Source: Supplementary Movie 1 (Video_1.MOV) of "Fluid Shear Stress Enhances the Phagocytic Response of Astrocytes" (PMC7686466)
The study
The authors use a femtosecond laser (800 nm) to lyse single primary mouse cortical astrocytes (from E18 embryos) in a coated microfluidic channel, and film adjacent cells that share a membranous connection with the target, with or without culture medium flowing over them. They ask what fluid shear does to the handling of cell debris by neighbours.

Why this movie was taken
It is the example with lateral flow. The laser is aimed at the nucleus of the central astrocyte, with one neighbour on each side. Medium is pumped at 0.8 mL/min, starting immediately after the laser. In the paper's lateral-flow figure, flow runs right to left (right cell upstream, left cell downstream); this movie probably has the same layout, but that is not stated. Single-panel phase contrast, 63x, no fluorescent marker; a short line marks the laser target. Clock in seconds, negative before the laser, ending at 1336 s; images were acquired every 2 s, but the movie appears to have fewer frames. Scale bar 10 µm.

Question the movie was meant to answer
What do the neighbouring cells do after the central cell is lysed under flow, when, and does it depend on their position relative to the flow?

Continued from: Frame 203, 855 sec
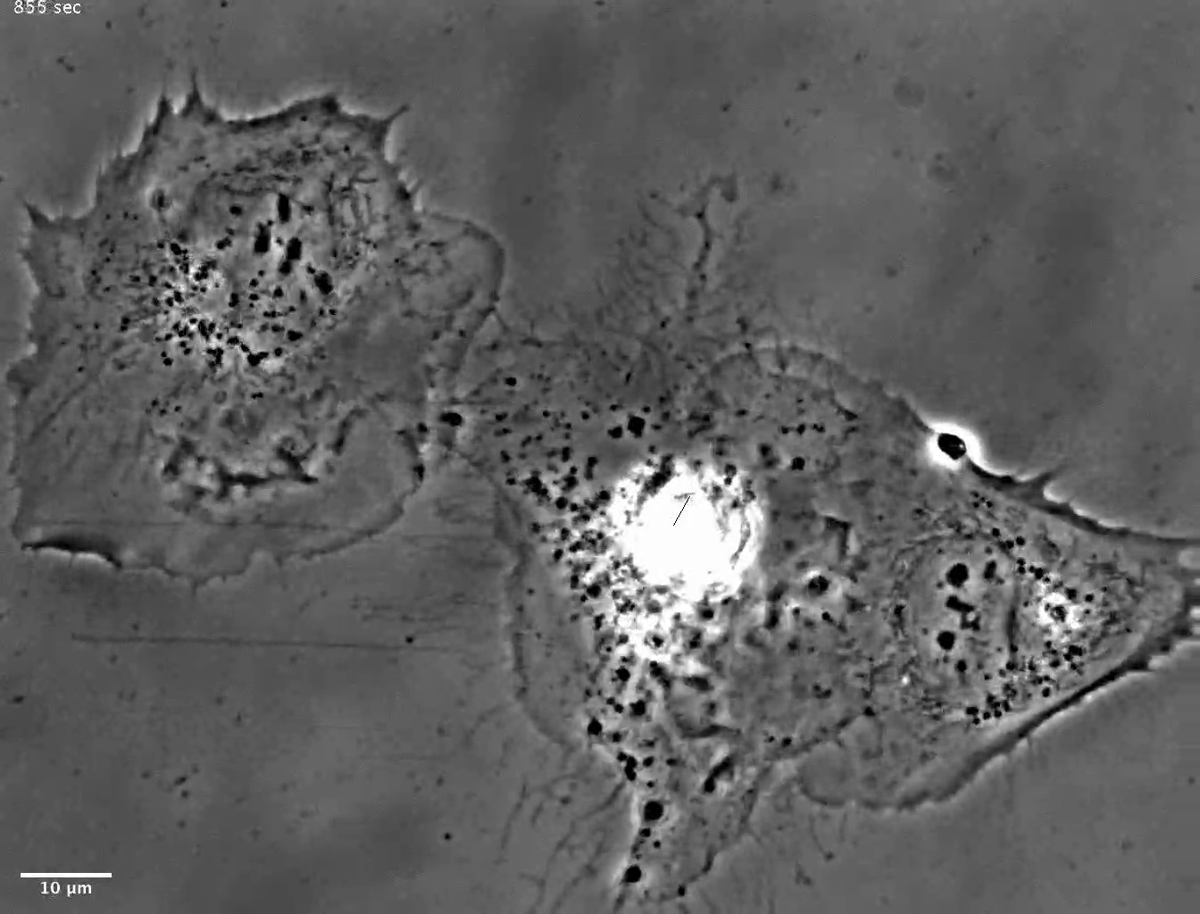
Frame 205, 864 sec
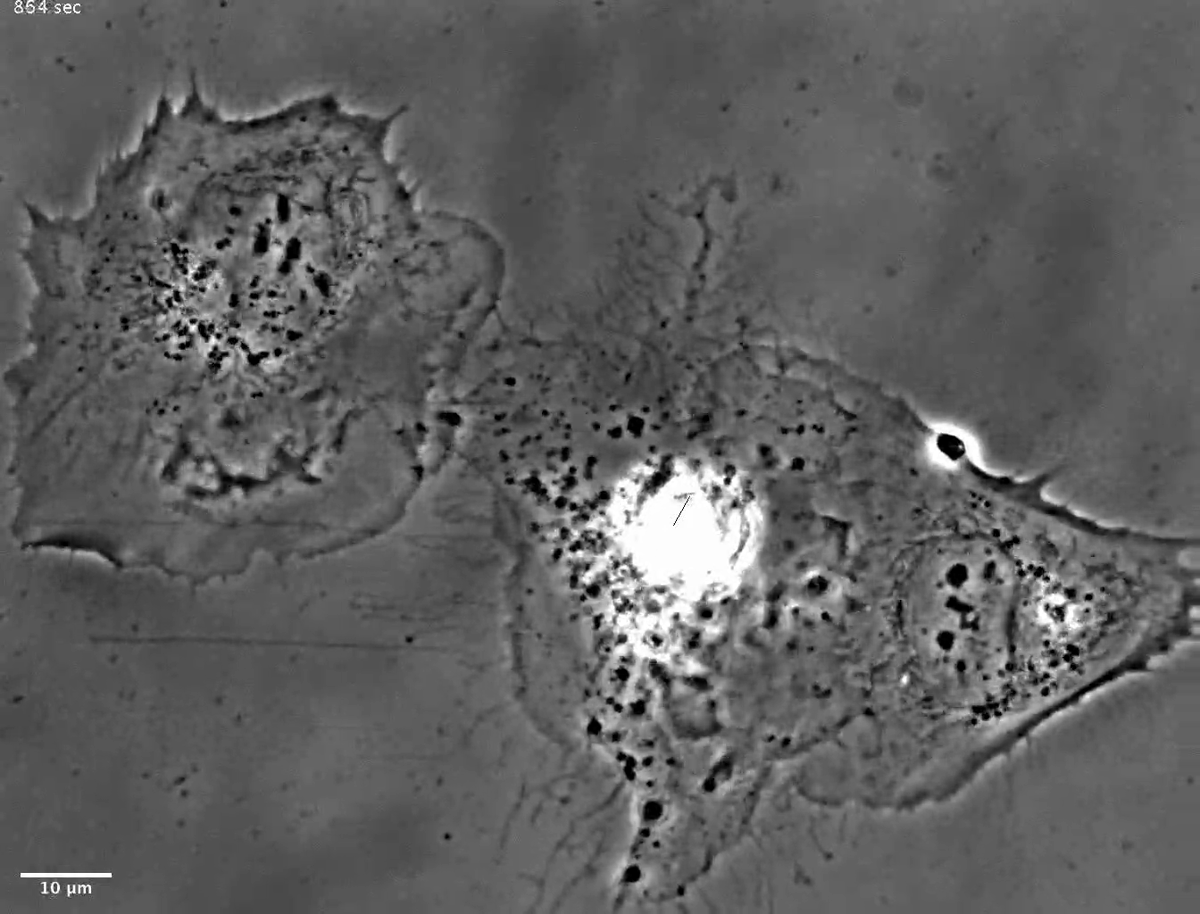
The contacts hold steady over these 9 s, while both neighbours keep remodelling small membrane folds. In the upstream neighbour's front, the curved folds among the target's lower granules rearrange: the larger one now outlines a rounded patch about 5 µm across, and the one beside it shortens. This pace suits actin-driven ruffles. A cup starting to form is possible, but overlapping folds would look the same, and no enclosed debris is shown. The rim of its upper lobe becomes less smooth without a clear advance.

The downstream neighbour's crescent ridge changes shape slightly, but the lamella in front of it and its contact hold. At about 859 s a bright streak crosses that ridge and is gone by 864 s. It is probably loose material blurred by fast flow, since it lies along the flow axis, so it is not a membrane event. The carcass's remnant and granules stay anchored even as such material passes.

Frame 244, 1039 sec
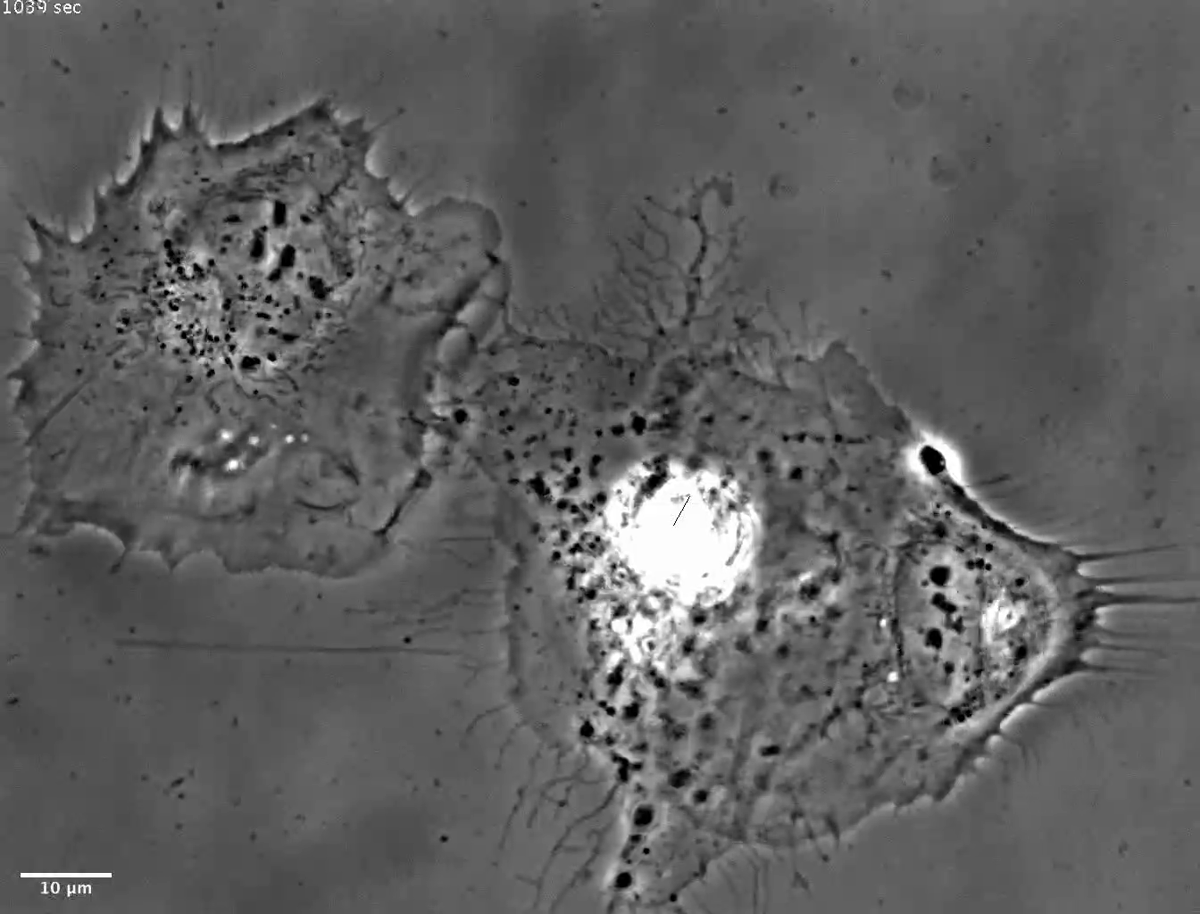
The upstream neighbour's rear is giving way while its front stays spread on the carcass. From about 890 s its rear edge creeps downstream, about 4 µm by 981 s, then accelerates to about 10 µm by 1039 s, leaving taut retraction fibres. This is expected when actomyosin contraction steadily peels rear adhesions, each loss loading the rest. Its nucleus follows by about 1.5 µm in the downstream direction, so shear could assist. In front, its lower lamella fills the remaining notch by about 954 s and merges with the target's tail, and a small lobe grows on its upper margin. The rounded patch among the target's lower granules was gone by 891 s, so it was probably a passing ruffle rather than a closing cup.

The downstream neighbour's main front stays put, and chambered folds line its upper contact. Its crescent ridge shrinks as several refractile spots appear within it from about 954 s; these are probably macropinosomes, since closing ruffles, including circular dorsal ones, are known to seal fluid-filled organelles (PMC8355319), though fluid uptake and debris uptake look alike here. Its far margin keeps drawing in.

The target's remnant stays anchored. Its granules increasingly overlap the upstream cell, but enclosure is unproven.

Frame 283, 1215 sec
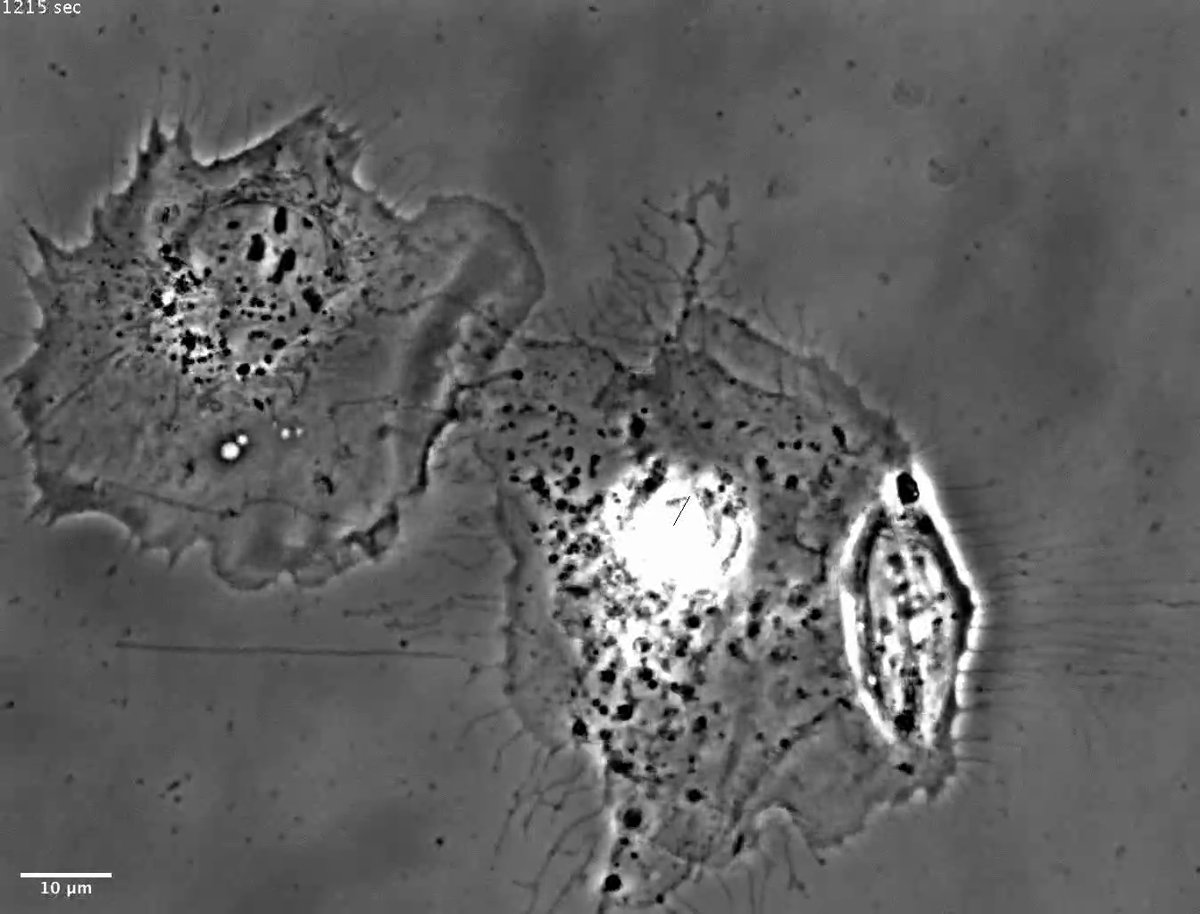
The upstream neighbour's rear snaps free, and its cell body gathers against the carcass. After its gradual peeling, the rear recoils about another 12 µm by 1062 s, most of it within about 10 s near 1050 s, leaving long retraction fibres, and the perinuclear body becomes a thick, strongly haloed spindle. It then changes only slowly, as expected when a fast adhesion failure releases contractile tension. Shear may have helped, because the recoil is downstream. Its front lamella stays spread and gains ground along the target's upper fringe, arguing against simple cell collapse, although a notch opens in its lower margin by 1188-1215 s. The nucleus moves about 5 µm downstream, most of it during the snap, so this is mainly rear retraction rather than migration of the whole cell.

The downstream neighbour's corner lobe advances about 5 µm against the flow, replacing the chambered folds with smooth lamella backed by a broad ridge, while its far margin draws in a further 1-2 µm. Its refractile spots become fewer and one enlarges by 1156 s, probably through macropinosome fusion. Their contents remain unknown, and the target's nuclear remnant is still anchored and not visibly enclosed.

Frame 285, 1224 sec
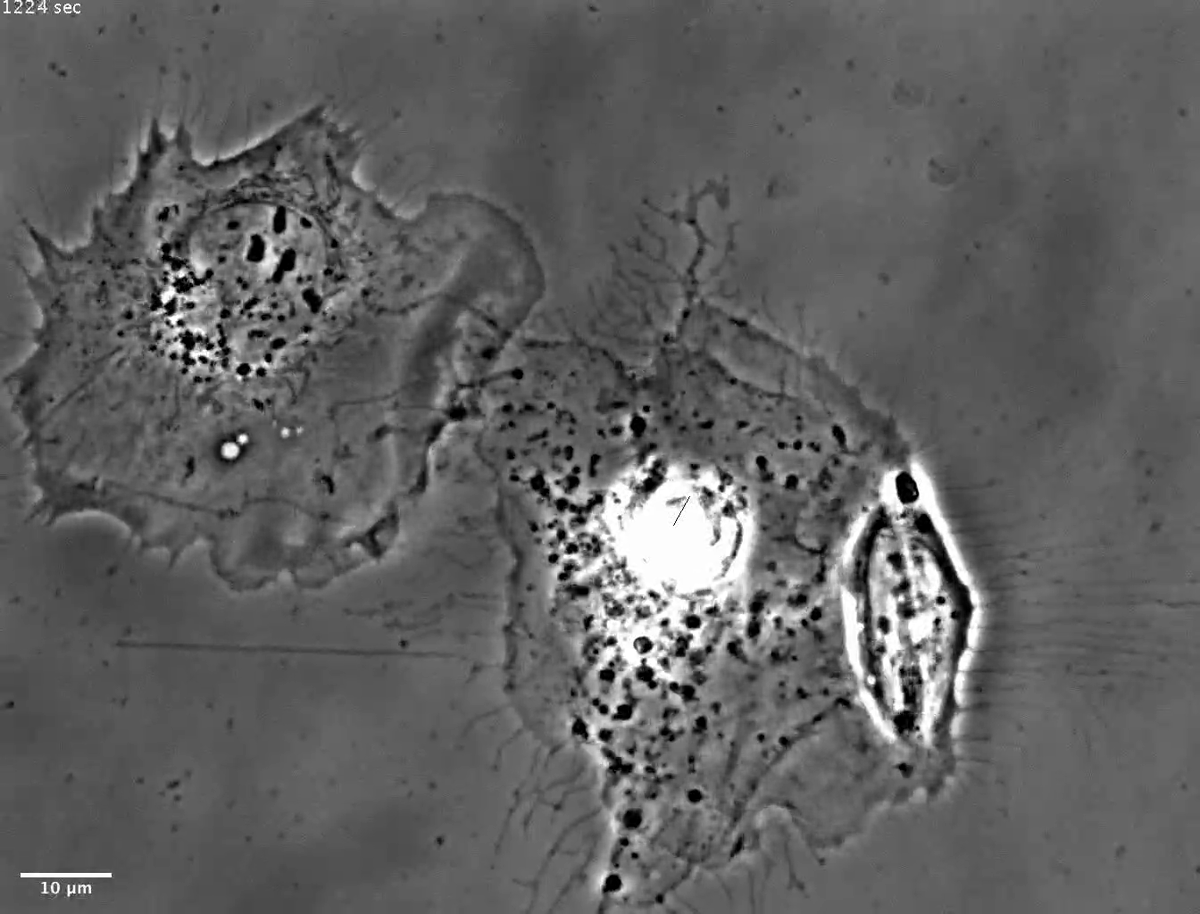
The contacts around the carcass hold over these 9 s, so both neighbours are in a slow phase between larger rearrangements. The upstream neighbour keeps its contracted spindle-shaped body, rear retraction fibres and lower notch in place. This fits rear tension having largely been released at the earlier detachment, with the remaining adhesions now bearing the load. Its front over or under the target shows no further gain.

The downstream neighbour makes the only likely change: the dark fold along its edge beside the target becomes thinner and more broken by 1224 s, while the edge itself stays put. Actin-driven folds can flatten this quickly, but a slight refocus also sharpens the target's granules, so part of this may be optical. The broad ridge and the probable macropinosomes persist.

A rounded, ring-like body below the nuclear remnant stands out more clearly, but it was already faintly present and is not evidence of new uptake. The remnant stays anchored.

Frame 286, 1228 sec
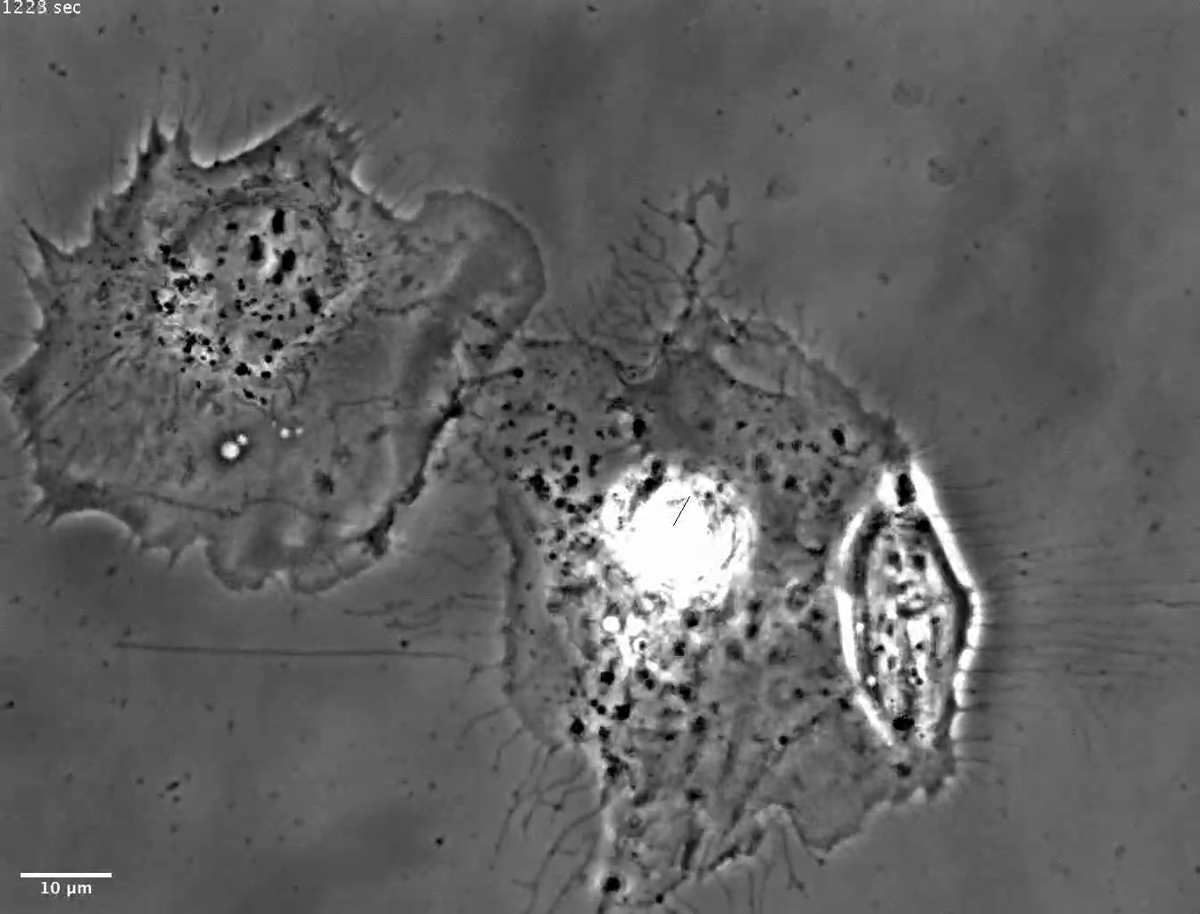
Nothing in the system clearly moves in these 4 s. A focus change alters many organelles at once: the target's granules and those in the downstream neighbour blur or lighten without leaving their places, and the ring-like body below the nuclear remnant seems to turn into a bright sphere. That reversal suits a rounded vesicle or droplet viewed at a new focus, so neither granule loss nor digestion should be inferred.

The downstream neighbour's edge fold looks dark and continuous again, so I should correct the last note: its thinning at 1224 s was probably mostly optical rather than actin-driven flattening. Its probable macropinosomes persist.

The upstream neighbour keeps its spindle-shaped body, rear retraction fibres and lower notch, as expected if contractile tension and the remaining adhesions are near balance. Cell edges stay fairly sharp while the granules blur, so those granules probably lie at a different height from the thin lamellae. That alone cannot show whether they are inside or beneath the upstream cell. The remnant stays anchored under flow.

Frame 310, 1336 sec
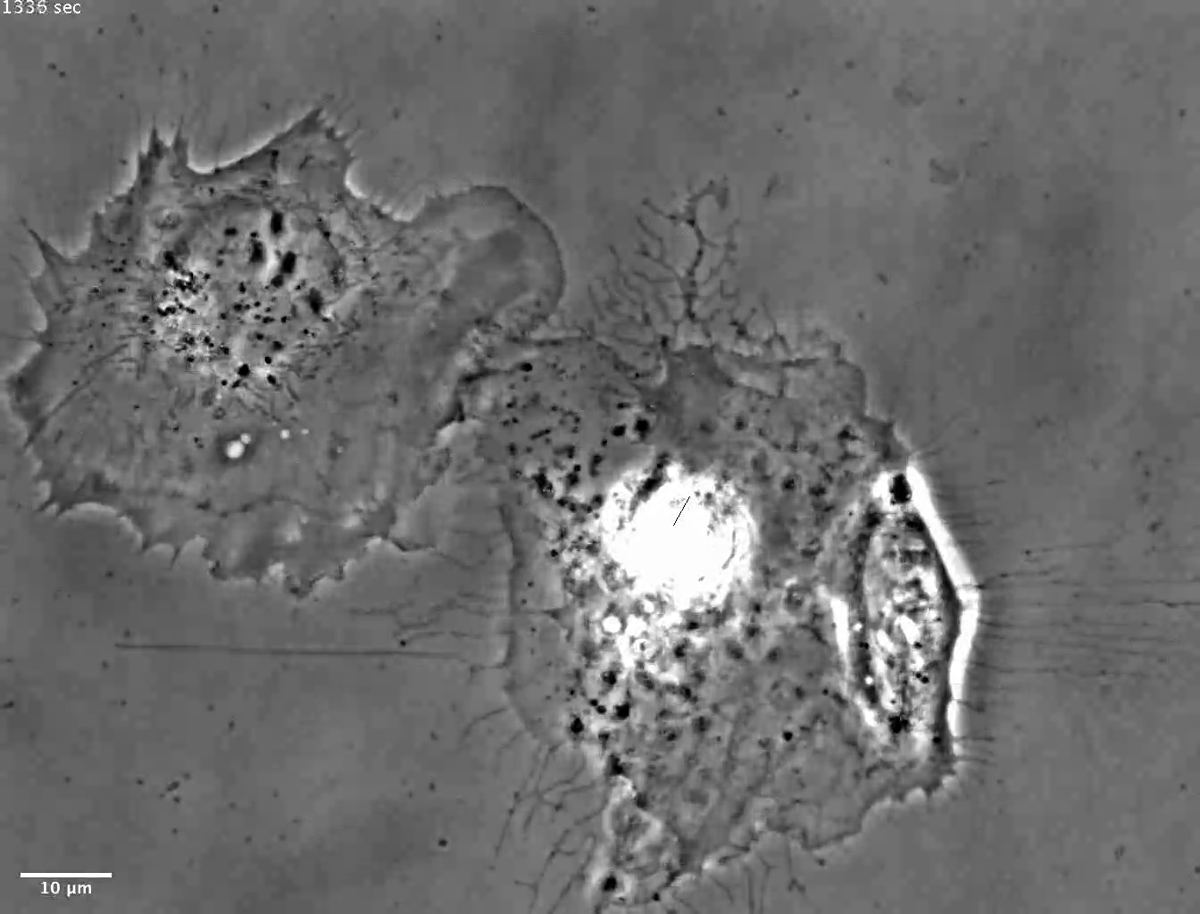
The upstream neighbour resumes spreading around the carcass after its rear detachment. Its lower notch becomes shallow by the end, and by about 1290 s its upper margin has pushed out into a shoulder several micrometres wide, as expected of renewed actin-driven extension. The halo along the carcass-facing side of its spindle-shaped body fades in its upper part, so the body is probably flattening forward there, while the rear stays thick and tethered by retraction fibres. A rounded fold curls around the target's tail tip, possibly a ruffle or an early cup.

The downstream neighbour's corner lobe gains about 2-3 µm against the flow. Its dark edge fold breaks up and stays gone, leaving a thin lamella reaching slightly farther toward the target; its probable macropinosomes persist.

At the end, the nuclear remnant is still anchored near 15 µm. Both neighbours have moved toward the carcass and drawn in their far sides, the upstream one with the faster front and the larger overlap, but completed engulfment is not shown, and one cell per side cannot isolate the effect of flow.

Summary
Three joined astrocytes share membrane contacts, and probably tension, until the laser kills the central one at 0 s. Its nucleus becomes a refractile remnant and its thread-like organelles round up by 13 s. The remnant and most granules stay anchored, but the thin footprint does not: its lower-left lamella slips back about 4 µm between 225 and 706 s, then retreats another 3-4 µm suddenly near 750-800 s, when the upper lamella is lost too.

The upstream neighbour's margin recoils at 4-45 s, probably from lost tension. By about 63 s this cell is ruffling toward the carcass, and by about 200-225 s it has a lobe over or under it. It keeps spreading. Its rear creeps in from about 890 s, snaps free near 1050 s, and its body gathers into a thick spindle while its front stays spread.

The downstream neighbour polarises more slowly. From about 150 s its cleft-facing margin advances against the flow at roughly 0.8 µm per minute, while its far margin withdraws, about 16 µm by the end. Its contact tip speeds up at about 650-740 s, then stops. Its crescent ridge gives way to refractile spots, probably macropinosomes, from about 954 s, and its corner lobe extends until the end. Actin assembly in front and actomyosin contraction behind probably drive both cells, but neither is labelled. At 1336 s the remnant remains, with no proven enclosure.

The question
Partly answered. Both neighbours move toward the lysed cell under flow. The upstream cell retracts first (4-45 s), ruffles by about 63 s, and overlaps much of the carcass by 864 and 1336 s. The downstream cell does not recoil at first; it starts only about 1-2 minutes later, advances more slowly and covers less. A loose body crossing from right to left near 297 s, and threads trailing the same way, support the flow direction. The two cells differ in speed and coverage more than in kind. The upstream cell also began with a longer contact and a closer nucleus, and there is one cell per side and no static control here. Flow is not needed for such a response in general: in another study, astrocytes in dish cultures also ruffled toward a laser-lysed neighbour by 8.5 min (PMC7481337). Contact or overlap is clear; engulfment and digestion are not.

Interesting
1. The carcass sheds long threads downstream. One crosses the downstream cell from about 150 s, a hairpin about 40 µm long appears at 756 s just as the footprint gives way and fades within 20 s, and a straight strand nearly 40 µm long lasts from about 819 s to the end. They could be membrane tethers, released chromatin or retraction fibres; their presence is fairly sure, their identity unknown. Membrane and DNA dyes, with flow on and off, would distinguish these.

2. Both neighbours withdraw their far sides as their fronts advance: the downstream cell smoothly from about 150 s, the upstream cell late and ending in a snap. Contraction, shear or phototoxic stress could each act; shear pushes the upstream rear forward but would push the downstream far side away from the carcass, so it does not easily explain both. I am sure of the withdrawals, not the cause. Myosin inhibition, reversed flow and an unlysed control would test this.

3. The downstream cell forms refractile spots well behind its carcass-facing edge, where dorsal folds had been. They may be macropinosomes taking up fluid and soluble debris; moderately likely. Fluorescent dextran, a pre-labelled target and a pH-sensitive dye would show their contents and acidification.

